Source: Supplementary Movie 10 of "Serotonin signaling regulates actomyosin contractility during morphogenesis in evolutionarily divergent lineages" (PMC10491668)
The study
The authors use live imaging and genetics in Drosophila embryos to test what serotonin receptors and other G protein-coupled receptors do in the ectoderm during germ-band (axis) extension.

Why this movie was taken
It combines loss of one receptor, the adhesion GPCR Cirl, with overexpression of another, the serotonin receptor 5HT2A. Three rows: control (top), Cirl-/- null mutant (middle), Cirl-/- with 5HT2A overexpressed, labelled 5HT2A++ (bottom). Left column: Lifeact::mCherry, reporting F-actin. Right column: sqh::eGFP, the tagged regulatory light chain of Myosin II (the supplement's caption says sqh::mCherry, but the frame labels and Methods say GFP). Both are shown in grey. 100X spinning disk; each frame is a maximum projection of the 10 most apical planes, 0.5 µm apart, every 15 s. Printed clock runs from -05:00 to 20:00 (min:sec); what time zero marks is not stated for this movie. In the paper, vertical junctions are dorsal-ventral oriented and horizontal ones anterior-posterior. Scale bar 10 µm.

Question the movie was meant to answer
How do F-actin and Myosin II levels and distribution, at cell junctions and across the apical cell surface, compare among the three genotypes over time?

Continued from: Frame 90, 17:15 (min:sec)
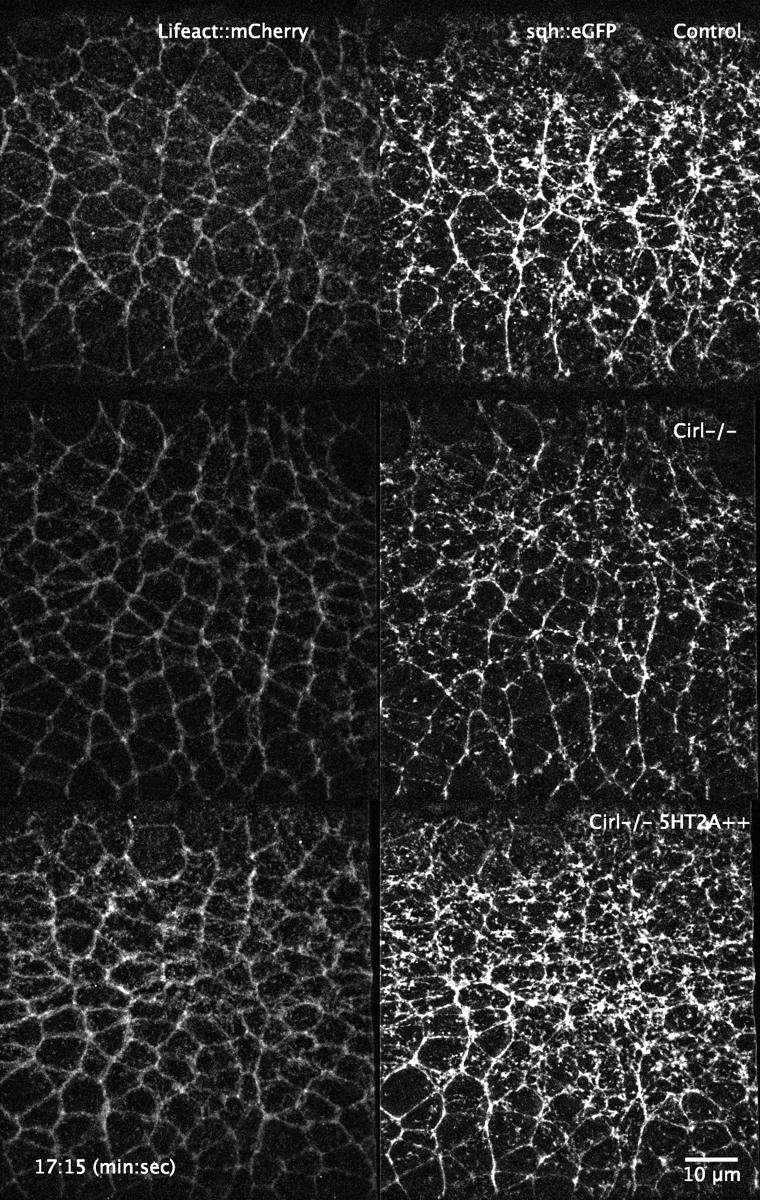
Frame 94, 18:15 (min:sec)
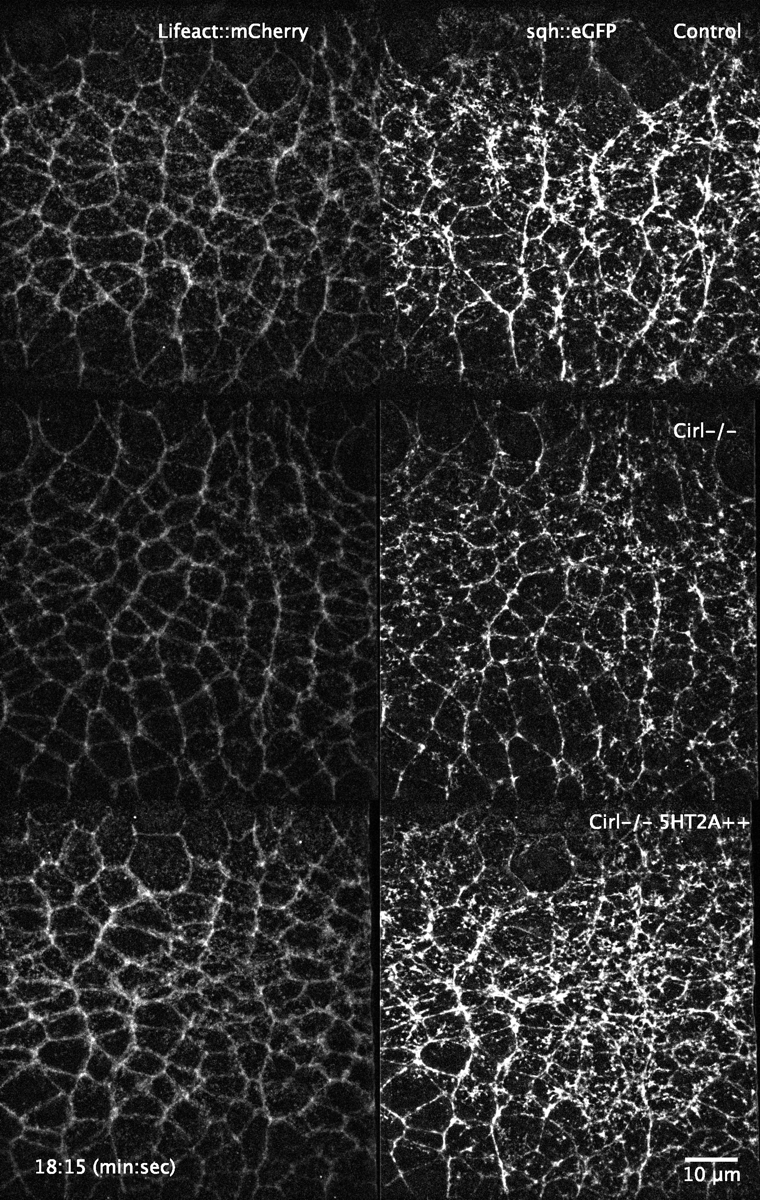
Cirl-/- 5HT2A++ cells extend their junctional network while one cell drops out of medial contractility. From about 17:45 Myosin II gathers along an oblique to vertical line above the paired cables, and by 18:15 it is a thick multicellular cable continuous with one of them. F-actin strengthens along it too, so actin probably accumulates or bundles there, alongside motor recruitment. The vertical line farther into the field sharpens, then breaks up among medial clusters. At the margin opposite the initially quiet half, one large apex becomes round by 18:00-18:15, with a thin outline and diffuse, nearly cluster-free Myosin II. This is the best candidate so far for mitotic rounding, but it does not divide here.

Control cells reload thick vertical cables as medial puncta thin by 18:15, and F-actin rises along one of them. Large cells at the margin opposite their initially quiet half are now nearly bare of medial motor.

Cirl-/- cells let their long cable break back into beads, and recruitment stays low.

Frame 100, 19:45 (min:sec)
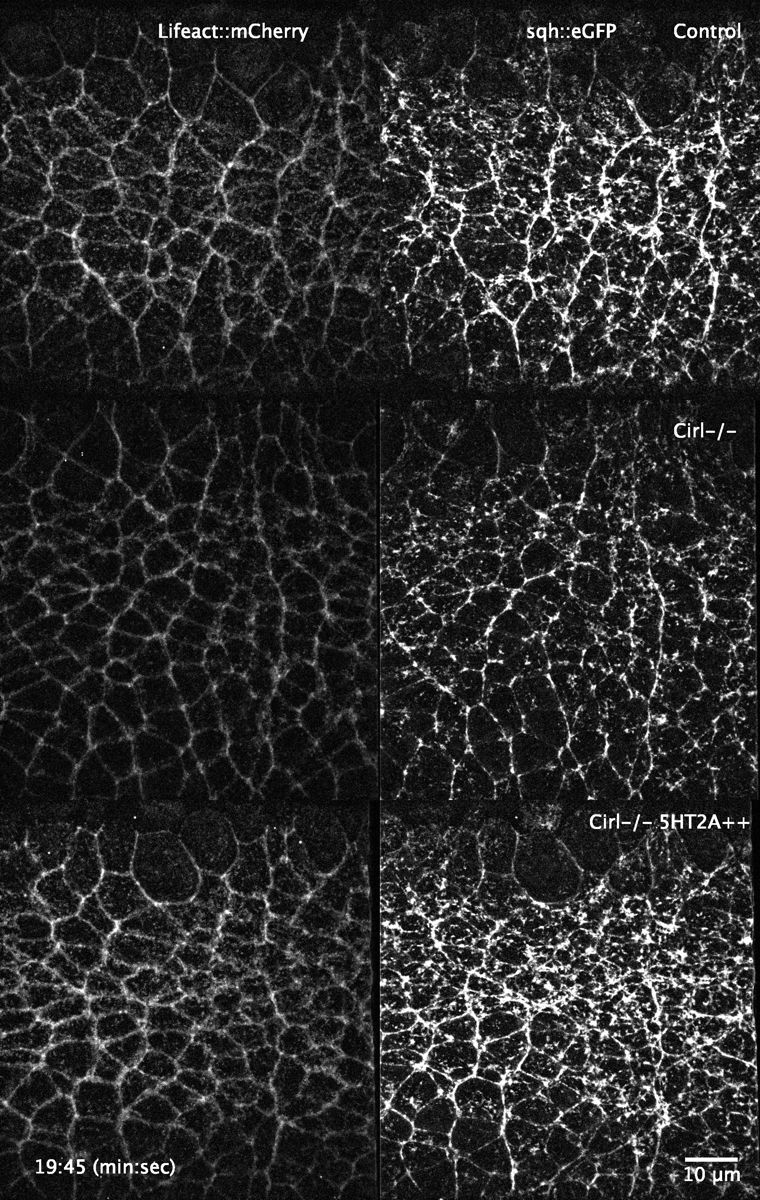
Marginal cells in the Cirl-/- 5HT2A++ sheet are leaving the contractile programme. The rounded apex noted at 18:15 enlarges and stays almost free of Myosin II clusters to 19:45, longer than the pulses seen here, and apices beside it also clear. Mitotic rounding is now likelier than relaxation, though none divides. Bare cells line the same margin in control and, less strikingly, in Cirl-/-, so this is probably a regional cell state and not an effect of excess receptor. Tissue has flowed away from this margin throughout, so it is probably dorsal, and non-neural ectoderm there divides early in other embryos (PMC11165716). By contrast, one apex beside the paired cables clears at 19:00-19:15 but regains puncta by 19:45, a pulse-like lull. Farther in, the thick oblique cable and its F-actin weaken, while the vertical line deeper in the field sharpens amid dense medial motor.

Control cells crowd with medial Myosin II around 18:45-19:00, then reload several thick vertical cables by 19:15-19:45, with F-actin strengthening along one.

Cirl-/- cells relink their long cable by 19:00 and largely hold it, with sparse medial puncta: polarity persists at low recruitment, whereas 5HT2A++ still sustains high amplitude without Cirl.

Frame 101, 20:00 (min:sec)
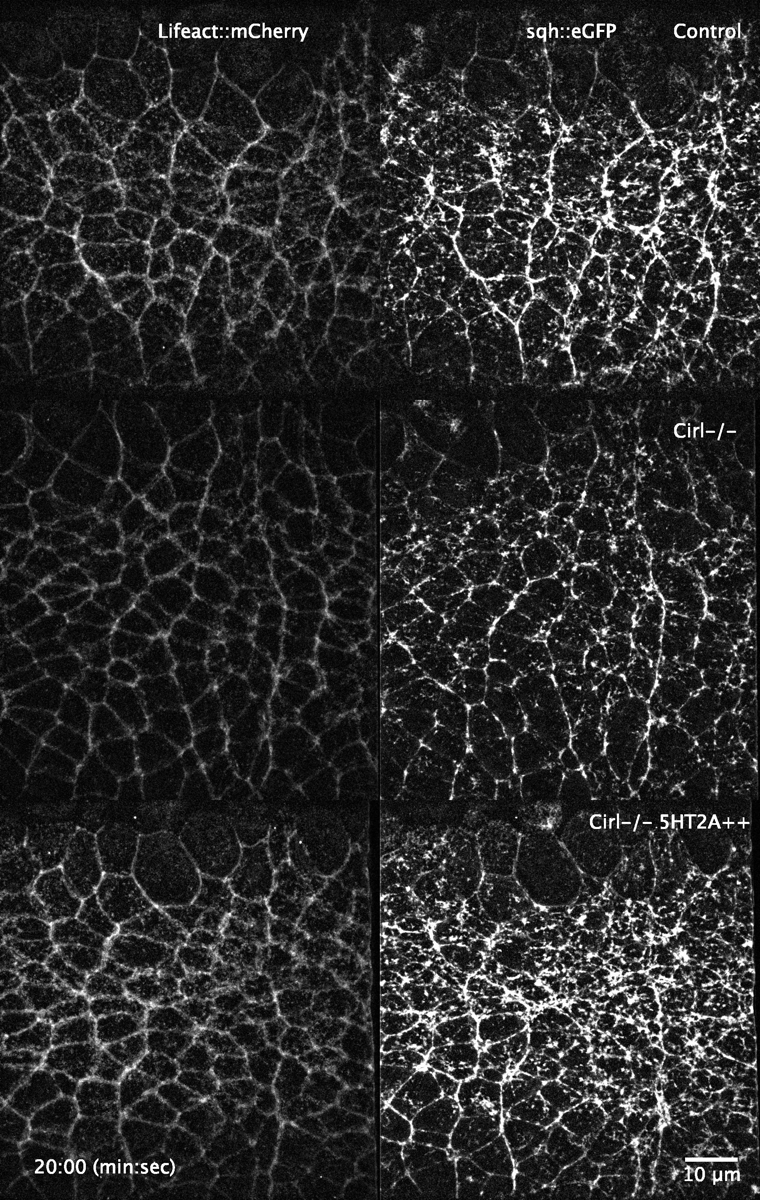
Over these last 15 s all three sheets only turn over motor within the patterns they already had. In Cirl-/- 5HT2A++ cells, medial clusters rearrange from apex to apex, and Myosin II draws into a tighter oblique band meeting the upper end of one paired cable. The vertical line deeper in the field stays loaded but looks more beaded. The rounded marginal apex is still bare and undivided, so mitotic rounding remains unproven. Control cells keep their thick vertical cables while the puncta between them reshuffle, and Cirl-/- cells hold their long cable with sparse medial motor.

Without Cirl, both Myosin II pools have therefore stayed weak to the end, though junctions remain aligned. Excess 5HT2A raises both pools above Cirl-/-: vertical junctions come up only to about the control level, while horizontal junctions and the medial pool exceed it. F-actin differs less over time. 5HT2A probably activates Rho1-Rok signalling without needing Cirl, but one embryo per genotype and no 5HT2A++ sheet with Cirl intact in this movie leave open whether Cirl modulates that response.

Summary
The ectoderm elongates as Myosin II pulls on apical actin in two pools: pulsing medial clusters, and junctional motor biased to vertical contacts. At first all three sheets are drawn dorsal-ventrally at 3-4 µm/min, probably ventrally by the mesoderm, and control's active cells are carried into the initially quiet half. The sheets then converge and extend: by 20:00 control tissue has lengthened about 2.2-fold along the anterior-posterior axis, each mutant sheet about 1.6-fold. Cells lose their dorsal-ventral stretch, but shape change covers only part of this, so cells must be rearranging. One vertical contact in Cirl-/- shrinks to a four-cell point by about -00:45; I resolved no complete exchange. Medial clusters reshuffle within 15-60 s, while vertical cables thicken, bend and thin over minutes. Cirl-/- cells recruit less motor yet keep vertical cables to 20:00. Cirl-/- 5HT2A++ Myosin II starts highest, climbs until about 13:30 and then levels off. F-actin changes far less, so motor recruitment, probably through Rho1-Rok, is the likelier main variable.

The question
Partly answered. Cirl-/- cells have less Myosin II than control, medially and at junctions, but keep vertical bias: vertical junctions carry about 1.3 times the signal of horizontal ones, against 1.4 in control. Adding 5HT2A raises both pools above Cirl-/- throughout. Compared with control, its excess is clear on all junctions early; from about 02:00 vertical junctions are equal, and the excess is medial and horizontal, so bias falls to about 1.1. F-actin marks junctions in all three, is dimmest and nearly constant in Cirl-/-, and rises about 14% with 5HT2A++. Thus 5HT2A can raise Myosin II without Cirl. Another movie of the paper repeats the low Myosin II of Cirl-/-. One embryo each, some display saturation and no matched 5HT2A++ sheet with Cirl leave effect size and interaction open. Slower extension cannot be assigned to genotype: control lengthening in the paper's other movies ranges from about 1.4- to 2.3-fold.

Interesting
1. By 20:00, large rounded cells nearly free of Myosin II clusters line the same margin in all three sheets. Tissue flows away from it, so it is probably dorsal, and the cells may be non-neural ectoderm, which divides early in other embryos together with the midline (PMC11165716). The loss of clusters is clear; identity and mitosis are guesses. Test with dorsal-ectoderm and *single-minded* markers, phospho-histone H3, and *string* mutants.

2. In Cirl-/- 5HT2A++ cells, apices end wide along the anterior-posterior axis (dorsal-ventral to anterior-posterior ratio about 0.83, against 0.97 in control), with Myosin II streaks running that way. Motor may align to tension, or less directional contraction may leave cells stretched. Rearrangement still seems to supply most of the extension. Sure of the shape, unsure of cause. Test by cell tracking and laser ablation in both orientations.

3. Long vertical cables recur in Cirl-/- cells despite scarce motor, at 20:00 roughly 30 µm apart. They might mark parasegment boundaries, which enrich Myosin II within 15-20 min of extension onset (PMC4915814) and barely depend on Toll-2, -6 or -8 (PMC9687003). Low confidence. Test with Engrailed or Wingless reporters, and with Tartan loss.

